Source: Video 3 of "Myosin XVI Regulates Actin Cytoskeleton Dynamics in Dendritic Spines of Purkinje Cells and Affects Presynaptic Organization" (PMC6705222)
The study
The authors ask whether myosin XVI, a neuronal unconventional myosin known to bind a regulator of actin polymerization (the WAVE regulatory complex), plays a role in the actin cytoskeleton of dendritic spines and in synapses of mouse cerebellar Purkinje cells.

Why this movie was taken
It is part of the basic description of where the myosin is found in the cell. It shows dendritic spines of a live Purkinje cell in mouse cerebellar culture, 15 days in vitro, with no drug treatment. The cell expresses GFP-tagged myosin XVI heavy chain (mGFP-MYO16, green) and F-tractin, a live F-actin marker (magenta), so overlap of the two looks white. Single panel, single confocal plane (spinning disk), about 2 s per frame for just under 5 min; the clock reads min:sec. Images were denoised, bleach-corrected and averaged over three frames. Scale bar 2 µm according to the movie caption (the legend of the related still figure gives 5 µm).

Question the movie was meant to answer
How do the distributions of tagged myosin XVI and F-actin compare in the spines of a live Purkinje cell over time?

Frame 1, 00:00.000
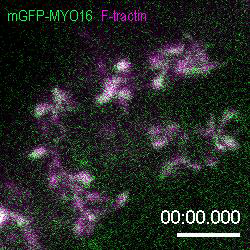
The spines of a Purkinje cell are small protrusions from its dendrites that, in the cerebellum, mostly receive excitatory input from granule-cell parallel fibres. Actin filaments give each spine head its shape and help anchor its receptors. Work in other neurons shows a fast pool of this actin turning over in under a minute and a stable pool over many minutes (PMC4122166), with the WAVE regulatory complex activating Arp2/3 to build branched filaments. Myosin XVI binds that complex through its tail (PMC7464383), so it could influence actin where the filaments assemble. With no drug present, the movie asks whether the tagged myosin sits with F-actin and whether that relationship lasts as spines change shape.

At the start, F-actin is concentrated in discrete clumps, probably single spine heads or crowded groups of them, and the dendritic shafts are barely visible. The brightest compact heads are about 0.4 µm across by the 2 µm scale bar, plausible for spines. Myosin XVI is enriched in many of the same heads, but the match is incomplete: some F-tractin-rich areas carry little myosin, while in several heads myosin is strongest toward one edge. That offset might reflect a subregion of the head, such as its tip, but noise and a single confocal plane make this uncertain. One frame cannot show turnover or movement.

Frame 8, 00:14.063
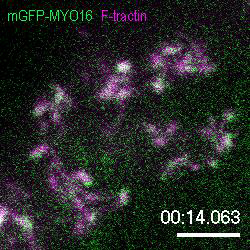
The spine heads stay in place over these 14 seconds while some reshape, as expected if their actin is being continually remodelled. The clearest case is an F-actin-rich head in the cluster farthest to the right. It starts elongated sideways and, over several successive frames, becomes more upright, with its outline shifting by roughly 0.2 µm. Local assembly and disassembly of branched filaments could do this, but so could the head tilting through the single focal plane.

Myosin XVI stays with the F-actin as this head reshapes and ends up strongest along its outer side. The compact head at the top centre keeps both signals with little change in form, so the association holds in quiet and reshaping heads alike. In the isolated head at the left, myosin remains biased to one edge, and the bias points in different directions in different heads. That makes a simple offset between channels less likely and modestly strengthens the idea of a subregion within the head. Whether individual myosin molecules stay or exchange cannot be told from this signal.

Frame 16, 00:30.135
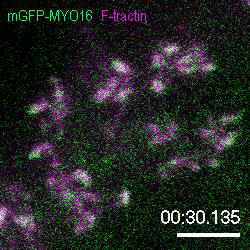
Several spines lengthen over these 16 seconds, and myosin XVI sits toward the end that advances. In the right-hand cluster, the uppermost spine changes from a compact spot to a short rod lying outward from about 22 seconds, its outer edge advancing by only about 0.1 µm by 30 seconds. Its F-actin lies mostly behind a myosin-rich tip. Two heads at the left also draw out, with myosin at their outer ends. The top-centre head, quiet until now, elongates obliquely to nearly 0.6 µm, and its myosin becomes biased toward its upper-left end.

Because these spines extend in different directions, sideways drift of the whole field is unlikely. A slight focus change could still expose more of a tilted spine. Probably, branched actin assembly pushes the membrane outward, with myosin XVI held near the advancing end, perhaps through the WAVE complex. This strengthens the idea of a subregion within the head, but does not show that the myosin drives extension: it could simply be carried along with the tip.

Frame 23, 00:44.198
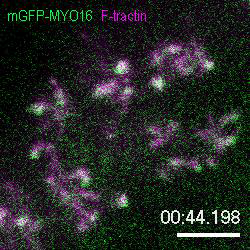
Some of the spines that had stretched out now shorten, so their extension was reversible within about half a minute. The top-centre head draws in from an oblique shape nearly 0.6 µm long to a compact one of just over 0.4 µm, mostly between 34 and 42 seconds. The upper-left head also becomes more compact, while the uppermost spine of the right-hand cluster stays largely extended. Because neighbours behave differently, each spine probably sets its own balance of actin assembly and disassembly, although tilting through the focal plane could also shorten a head's profile.

Myosin XVI remains with F-actin in the shortened heads, so its enrichment does not require ongoing extension. In the top-centre head its bias shifts from the upper-left end to the lower-left edge, which argues against a fixed tip domain there. In the head across the gap to its right, myosin rises relative to F-actin by about a fifth, suggesting that the ratio can change. The central F-actin-rich group rearranges yet stays myosin-poor, so actin remodelling does not always come with strong myosin enrichment.

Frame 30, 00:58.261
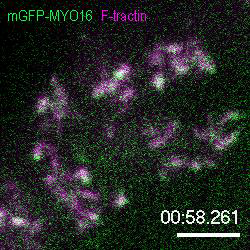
The spines keep remodelling, but each in its own direction, so they probably swing and change shape about anchored bases rather than simply growing and shrinking. The upper-left head turns from sideways to upright, mostly between 48 and 54 seconds. In the right-hand cluster, the uppermost spine pushes its myosin-rich tip about 0.2 µm farther out, reaching its greatest length at about 52 to 56 seconds, while the lower spine curves into a crescent. The top-centre head lengthens again, to about 0.5 µm but along a different diagonal, so its shortening was not a final state. Uneven branched-actin assembly around the heads could explain this, although tilting remains possible.

In the top-centre head, myosin XVI occupies the lower-left end, the side it already favoured before the head stretched, and F-actin dominates the other end. Its position may therefore foreshadow the new axis, but one case is weak evidence. In the upper-left head, myosin loses its strong outer bias and overlaps F-actin more evenly. The central group again rearranges its F-actin into an oblique band while staying myosin-poor, supporting the earlier view that remodelling does not require strong myosin enrichment.

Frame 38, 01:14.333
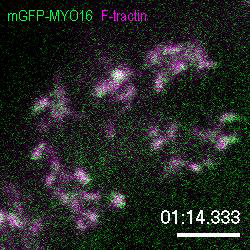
The spines keep cycling between extended and compact shapes, and myosin XVI and F-actin can now be seen separating within single spines. In the right-hand cluster, the lower spine straightens from its crescent by about 64 seconds. By 72 seconds its outer end is myosin-rich and its base F-actin-rich, resembling its uppermost neighbour. Probably the dense actin stays near the base while myosin remains in a thinner tip, perhaps bound to the WAVE complex, though tilting could also thin the actin signal.

The upper-left head swings back sideways and regains its outer myosin bias, so that polarity is reversible. The top-centre head rounds up by about 66 seconds, with both signals overlapping again, so myosin's end did not predict lasting growth. The head to its right dims and loses its strong myosin enrichment while F-actin remains. Defocus alone should dim both together, so this supports a changing ratio. The central actin band breaks into clumps, again with only modest myosin.

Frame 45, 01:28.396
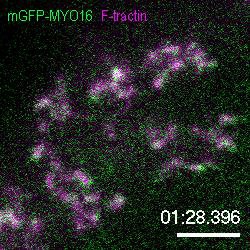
Myosin XVI is redistributing among spines within about 15 seconds, becoming concentrated in one while its enrichment falls in another. In the small F-actin-rich spine below the right-hand cluster, myosin is only modest at first, then builds up at the outer side from about 78 seconds and forms a distinct patch beside the F-actin by 84 to 88 seconds. The cluster's uppermost spine, long extended with a myosin-rich tip, draws in slightly and becomes more evenly mixed, mainly after about 80 seconds. Because myosin rises in one spine as it falls relative to F-actin in its neighbour, a uniform focus or brightness change is unlikely. Local binding and release, perhaps involving the WAVE complex, or movement within each spine could explain this.

The lower spine swings its outer end downward by roughly 0.25 µm, with myosin still toward the end, so polarity can survive reorientation. The top-centre head stays compact and rich in both proteins, whereas the central group's F-actin clumps reorganise into a V with only modest myosin.

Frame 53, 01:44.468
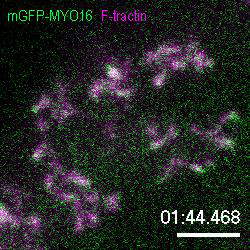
The uppermost spine of the right-hand cluster rebuilds the polarity it had just lost, so an evenly mixed head is a passing state rather than an end point. By about 94 to 98 seconds myosin XVI is again concentrated at its outer end with F-actin behind, and from about 102 seconds the spine bends upward with the myosin still at the tip. The upper-left head also slants outward and ends with a small myosin-rich tip. Recurrence at the same outer ends suggests that these tips repeatedly offer binding sites, perhaps membrane-bound WAVE complex, or that dense actin withdraws and leaves myosin exposed.

In the small spine below the cluster, the myosin patch persists, but it mixes more with F-actin around 96 to 98 seconds before lying along the lower edge, so enrichment is not confined to the farthest tip. The isolated compact head at the outer side of the lower-left cluster, nearly still until now, begins to draw toward its cluster, by about 0.15 µm, and dims in both signals. The central group keeps its V shape, with myosin clearest at its lower corner; calling the whole group myosin-poor is therefore too simple.

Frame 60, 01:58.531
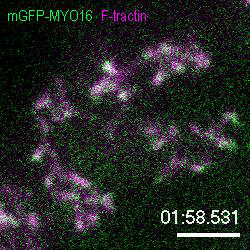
Myosin XVI keeps returning to spine ends while the F-actin behind them rearranges. The top-centre head, compact and fairly well mixed at 104 seconds, stretches up and to the left from about 112 seconds. Its myosin-rich end shifts by roughly 0.2 µm, with F-actin trailing behind. This head earlier favoured its lower-left side, so its polarity is rebuilt in a new direction rather than fixed to one site. Just below it, a sideways-stretched head rounds into a compact spot rich in both proteins, so neighbours still act independently. The isolated head of the lower-left cluster goes on drawing in, and by 119 seconds it has travelled about 0.4 µm and joined its neighbours, probably as its supporting actin shortens or the spine swings.

In the right-hand cluster, the uppermost spine's tip bends back downward and keeps its myosin while the F-actin at its base fades. Actin disassembly could explain this, as could the base leaving focus. Myosin retention there probably does not require dense local F-actin, which fits binding to membrane-associated WAVE complex but does not prove it. The upper-left head loses its small myosin tip, so not every tip is stable. The patch in the small spine below the cluster mixes with F-actin, then lies toward its outer edge again.

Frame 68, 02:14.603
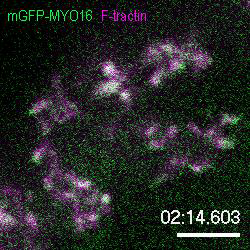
Polarity is lost in one spine as it forms in another, so these heads cycle independently between mixed and segregated states. The top-centre head draws back from its oblique stretch, and by about 128 to 132 seconds its myosin XVI again overlaps F-actin. The upper-left head meanwhile slants outward and regains a myosin-rich tip, clearest from about 132 seconds. It has now formed and lost this tip several times at the same outer end, which favours a recurring local binding site. The head that had drawn into the lower-left cluster stays there and brightens, its myosin rising by about half and its F-actin by less than a fifth, so the retracted head is enriched in myosin.

In the right-hand cluster, the uppermost spine's tip swings from downward to sideways by about 124 seconds and keeps its myosin. The small spine below flattens into a crescent with myosin along its lower edge, then mixes again after 128 seconds. From the neighbouring F-actin-rich head, a thin, faint process seen on and off since the start carries myosin with little detectable F-actin at its end. It probably has too few filaments to register, or myosin is held there by the membrane. The central V's lower corner becomes more F-actin-rich, so its myosin enrichment was temporary.

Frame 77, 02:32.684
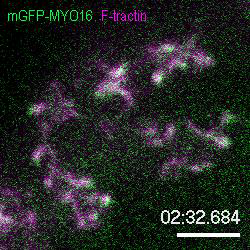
Myosin XVI and F-actin separate in opposite ways within one small group of spines, so myosin enrichment depends on more than how much actin is present. The top-centre head, compact and mixed until about 140 seconds, reshapes up and to the right by roughly 0.3 µm and carries myosin along its leading side. This is a third direction for its polarity, supporting sites that are rebuilt rather than fixed. The small head at the group's lower right instead thins from about 140 seconds into a curved F-actin-rich strand and loses most of its myosin. Probably its binding sites there were lost or its myosin moved away, though a head leaving focus could expose its neck.

Across the gap, the lowest head of the upper-right group rounds up while gaining myosin. In the right-hand cluster, the lower spine becomes more mixed and its uppermost neighbour dims in both signals after about 149 seconds, perhaps by defocusing. The thin myosin-bearing process fades by about 145 seconds, so it was transient or left the focal plane.

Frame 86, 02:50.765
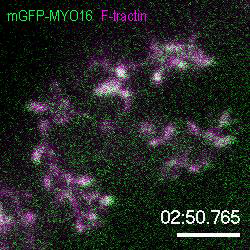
Two spines in the right-hand cluster sort myosin XVI from F-actin again while the top-centre head mixes them, so segregation and mixing remain independent from spine to spine. The cluster's lower spine, fairly mixed at first, swings its tip outward and sideways from about 164 seconds. By 170 seconds myosin lies along the lower edge and tip, with F-actin behind it on the upper side. In the small spine below, F-actin condenses into a compact spot from about 158 to 160 seconds, leaving a thin, faint, myosin-bearing outer end. Probably actin contracts or disassembles away from the tip while some myosin stays membrane-bound, though tilting could contribute.

The top-centre head retracts its oblique extension by about 160 seconds and stays compact, rich in both proteins. Below it, the upper part of the curved strand regains some myosin while its tail stays F-actin-rich, so the earlier loss was partly reversible. The cluster's uppermost spine remains dim but visible, and is more mixed than before.

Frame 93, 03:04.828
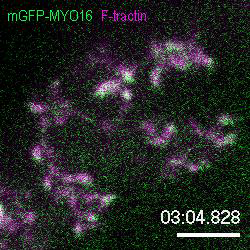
Myosin XVI again separates toward the outer ends of several spines while F-actin stays behind, so the mixed states of the last interval were temporary. The top-centre head, compact at first, stretches down and to the right by roughly 0.3 µm, with a myosin-rich lower end by about 181 to 185 seconds. This is yet another direction for its polarity, consistent with repeated rebuilding rather than one fixed tip. Just below it, the curved strand's upper part rounds into a compact spot rich in both proteins as its tail fades. The head across the gap lengthens and dims by about a quarter in both signals together, so its change may be thinning or defocus rather than a change in the balance of the two proteins.

In the right-hand cluster, the uppermost spine turns sideways and regains a myosin-rich end from about 177 seconds, so its dimming was not a loss of the spine. The small spine below keeps its F-actin spot while myosin becomes clearer at its outer end. The central V closes into a more continuous F-actin curve and gains myosin at one upper end. Probably local actin rearrangement repeatedly exposes or creates myosin-binding sites, although tilting could contribute.

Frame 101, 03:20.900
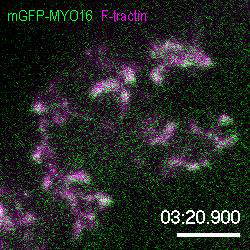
F-actin refills a myosin-rich spine end over these 16 seconds, showing that separation can be undone by actin returning as well as by myosin leaving. In the small spine below the right-hand cluster, myosin XVI forms a distinct outer patch around 193 to 195 seconds. By 199 to 201 seconds F-actin reaches into that end, and the spine becomes a nearly continuous strand with myosin mostly along its lower edge. New filaments probably assemble in or extend into the tip, perhaps through WAVE and Arp2/3 activity there, although tilting could bring filaments into focus.

Elsewhere, the top-centre head becomes upright and keeps its myosin at the lower end throughout, so this polarity outlasts the stretch that came with it. Below it, the F-actin-rich tail reappears from about 195 seconds, so its fading was not a lasting loss. The head across the gap rounds up and regains myosin relative to F-actin. The central curve's left arm fades after about 193 seconds while its right arm persists, suggesting local actin disassembly or partial defocusing.

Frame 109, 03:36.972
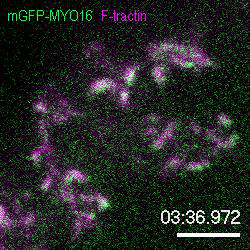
The spines re-sort myosin XVI from F-actin, and in the small spine below the right-hand cluster the two now separate across its width rather than only from base to tip. The nearly continuous strand there divides by about 209 seconds into a rounded, mixed inner part and a narrow outer part. From about 211 seconds myosin lies along the lower edge of that outer part with F-actin above it, so the actin that had refilled the end did not displace the myosin. Binding along one side of the membrane, perhaps through the WAVE complex, could explain this. The displacement is only about 0.03 µm, however, and most spine groups show a similar small downward bias of myosin, so tilt or a slight offset between the two channels could contribute.

In the cluster, the lower spine's outer end curves upward and keeps its myosin, while F-actin dominates behind it. The top-centre head rounds up by about 209 seconds, then stretches obliquely with myosin along its lower outer side. The central group's surviving arm instead condenses into an F-actin-rich band with little myosin, again showing that dense actin alone does not recruit it.

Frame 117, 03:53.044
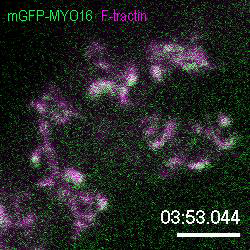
The upper-left head loses myosin XVI while its F-actin stays, so the myosin can leave a spine head without the head's filaments going first. Between about 217 and 229 seconds its myosin falls by roughly a fifth while F-actin hardly changes and the head stays in place. Defocus should dim both together, so release of myosin from its binding sites or its movement out of the head is more likely.

In the small spine below the right-hand cluster, myosin holds the lower edge until about 227 seconds, then overlaps F-actin more fully across a shorter, brighter body by 231 to 233 seconds, though a weak lower and outer bias remains. The cluster's uppermost spine also rounds up and mixes, while the lower spine's F-actin extends farther around its curve toward the myosin-bearing tip.

The isolated left spine becomes upright from about 227 seconds and ends as a small, myosin-rich head with less F-actin behind it. Below it, an arched head condenses into a compact one by about 225 seconds without changing its balance of myosin and F-actin. Probably local filament assembly and disassembly reshape each head while myosin binds and releases. The central F-actin band persists, its lower corner regaining some myosin.

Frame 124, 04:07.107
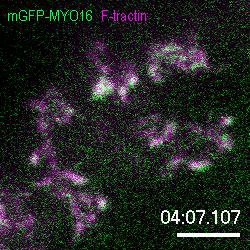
One spine head gathers myosin XVI while another goes on losing it. Beside the top-centre head, the large left-hand head of the same group rounds up and brightens, its myosin rising by roughly 30% from 231 to 243 seconds and its F-actin by about half as much, with myosin strongest along its lower edge. The upper-left head meanwhile dims in both proteins, leaving it poor in myosin. Opposite changes in two heads argue against a general focus or brightness change.

In the small spine below the right-hand cluster, myosin is again clearer along the lower edge from about 237 seconds, with F-actin above, which could reflect a membrane-side binding site, a tilted spine or a slight channel offset. In the cluster, the lower spine's curve draws together by about 243 seconds into a rounded, more mixed head on a thin, F-actin-bearing base, while the uppermost spine regains an outer myosin bias. The top-centre head stays compact, with myosin at its lower edge.

At the lower left, two spines on opposite sides of one thin branch stretch apart. The left one becomes a slender, myosin-poor F-actin strand, while the right one elongates and keeps its share of myosin at its outer end.

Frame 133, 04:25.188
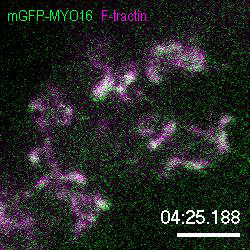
Myosin XVI and F-actin reverse their usual order in one spine, so myosin does not always occupy the outer end. In the right-hand cluster, the lower spine has myosin on the inner, upper side of its head by about 249 seconds. From about 255 seconds its downward-pointing end is F-actin-rich, with myosin and mixed signal behind. Filaments may have assembled at this end without recruiting much myosin, although tilting could also reverse the apparent order. This weakens a simple tip-targeting model and fits binding sites that move around the head.

In the small spine below, myosin holds the lower edge until about 261 seconds, then both signals dim somewhat as the spine thins. The left-hand head of the top group stretches obliquely from about 257 seconds, keeping myosin at its lower-left edge. The upper-left head reaches its lowest myosin at about 253 seconds, when its myosin signal is less than half the F-actin signal. As it turns sideways by 265 seconds, myosin returns at its outer end while F-actin rises little, so the loss was reversible. The central F-actin band straightens, and its lower end becomes richer in myosin only by 265 seconds, so actin reorganisation preceded enrichment there.

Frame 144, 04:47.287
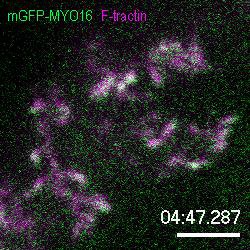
Myosin XVI returns to some spines while F-actin comes to dominate others, so the two proteins stay associated but their balance keeps changing. The upper-left head rebuilds a myosin-rich outer tip by about 277 to 283 seconds, with its F-actin also brighter than at 265 seconds. At the lower left, the slender F-actin strand that had been poor in myosin regains it toward its outer part by about 279 seconds. In the small spine below the right-hand cluster, myosin keeps a weak lower-edge bias and gathers into a compact patch rich in both proteins by 287 seconds.

In the cluster, the uppermost spine stretches slightly outward from about 277 seconds with a myosin-rich tip, while the lower spine's end stays F-actin-rich. The left-hand head of the top group loses about a fifth of its myosin, mostly after 273 seconds, but little F-actin. The top-centre head gains myosin and joins the spot below it in a short rod rich in both. Across the gap, myosin marks the lower end at about 277 seconds before F-actin dominates. The central band's lower end turns F-actin-rich by 277 seconds, so its enrichment was short-lived. Tilting may exaggerate some of these differences.

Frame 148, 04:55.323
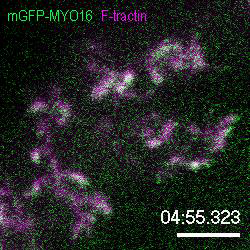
Myosin XVI holds its place in one spine while shifting in others, so over these 8 seconds local redistribution continues with little change in spine shape. In the small spine below the right-hand cluster, the compact lower patch persists throughout, now rich in both proteins, with F-actin above it. Beyond the neighbouring F-actin-rich head, the thin, faint process again shows a small myosin-rich end from about 291 seconds with little F-actin, suggesting that dense filaments are not needed to hold myosin, though it may simply have entered focus.

In the cluster, myosin also lines the outer edge where the upper and lower spines meet, clearest from 291 seconds, so its enrichment is not limited to tips. The central band's lower corner regains some myosin, and the head across the gap gains it relative to F-actin. The top-centre head stays compact and rich in both, and the upper-left head keeps myosin at its outer tip. Probably binding sites, perhaps on membrane-associated WAVE complex, form and disappear locally, but this movie cannot identify them or show that myosin drives the actin changes.

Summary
Purkinje spines hold dense F-actin that is remodelled while the spine stays attached to its dendrite. Myosin XVI, which binds the WAVE complex (PMC7464383), sits in the same spines, so it is placed where branched actin could be assembled. Over almost five minutes the spine groups persisted, but individual heads stretched, rounded up and swung independently of their neighbours. Many changes were 0.1 to 0.3 µm within 10 to 20 seconds. The largest were slower: one lower-left head drew in by about 0.4 µm between 1:24 and 2:00, and the top-centre head travelled about 0.4 µm one way by 2:01 and about 0.7 µm back by 3:49. Myosin XVI alternated between overlapping F-actin and concentrating at an end or edge, as in the right-hand cluster at 1:14. From 4:09 one spine there reversed the usual order, with F-actin at its end. The upper-left head lost more than half of its myosin between 3:19 and 4:13 while losing only about a third of its F-actin, then regained most of it by 4:43. Probably local filament turnover and reversible myosin binding produce these changes, although tilting through the single plane could mimic some. In another movie of this study, GFP-actin in three bleached Purkinje spines regained half of its lost signal in roughly 45 to 55 seconds, so the faster shape changes need not replace all the filaments.

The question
The movie answers largely yes for association and only partly for fine position. Tagged myosin XVI and F-actin are both enriched in spines throughout, and their pixel-by-pixel correlation stays at 0.86 to 0.89 from start to end without a trend, so association persists while spines change shape. The overlap is incomplete: some F-actin-rich areas carry little myosin, and the proportion varies between spines and over time. In the left and right groups myosin lies on average about 0.05 to 0.07 µm farther toward the outer ends than F-actin, in opposite directions on the two sides, so a single channel offset cannot explain it. The movie's compression shares fine brightness between the two channels, so exact overlap is probably overstated, and three-frame averaging blurs events shorter than about 6 seconds. Expressed tagged protein may not match endogenous myosin. The movie does not test whether myosin controls actin; knockout work reports faster F-actin turnover in Purkinje spines without it (PMC7464383).

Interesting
First, the upper-left head lost and regained myosin in place (3:19 to 4:43) with a smaller change in F-actin, so the myosin content of a spine may be set separately from its filaments. Confidence is moderate for the event, low for its cause. Photobleaching of the tagged myosin, imaged in three dimensions with a volume marker, would separate release from defocus.

Second, the top-centre head rebuilt its myosin polarity in several directions (0:30, 0:58, 1:58, 2:32, 3:04 to 3:20), which could mean that assembly sites move around a head. The directions differ by more than any shared channel offset, so confidence is moderate for the reorientation and low for its meaning. Cross-correlating myosin, Arp2/3 and membrane movement in three dimensions would test timing.

Third, a thin process carried myosin with little F-actin at its end (0:00 to 0:24, about 1:28 to 2:17 and 4:51), above local background, suggesting retention without dense filaments. Confidence is low to moderate. Myosin mutants lacking motor or WAVE-binding regions, and actin-depolymerising drugs, could separate the possible anchors. Myosin's repeated return to the lower edge of the small spine below the right-hand cluster (3:36 onward) is weaker evidence for a fixed site, because most groups share a small downward bias; a channel-registration control is needed.

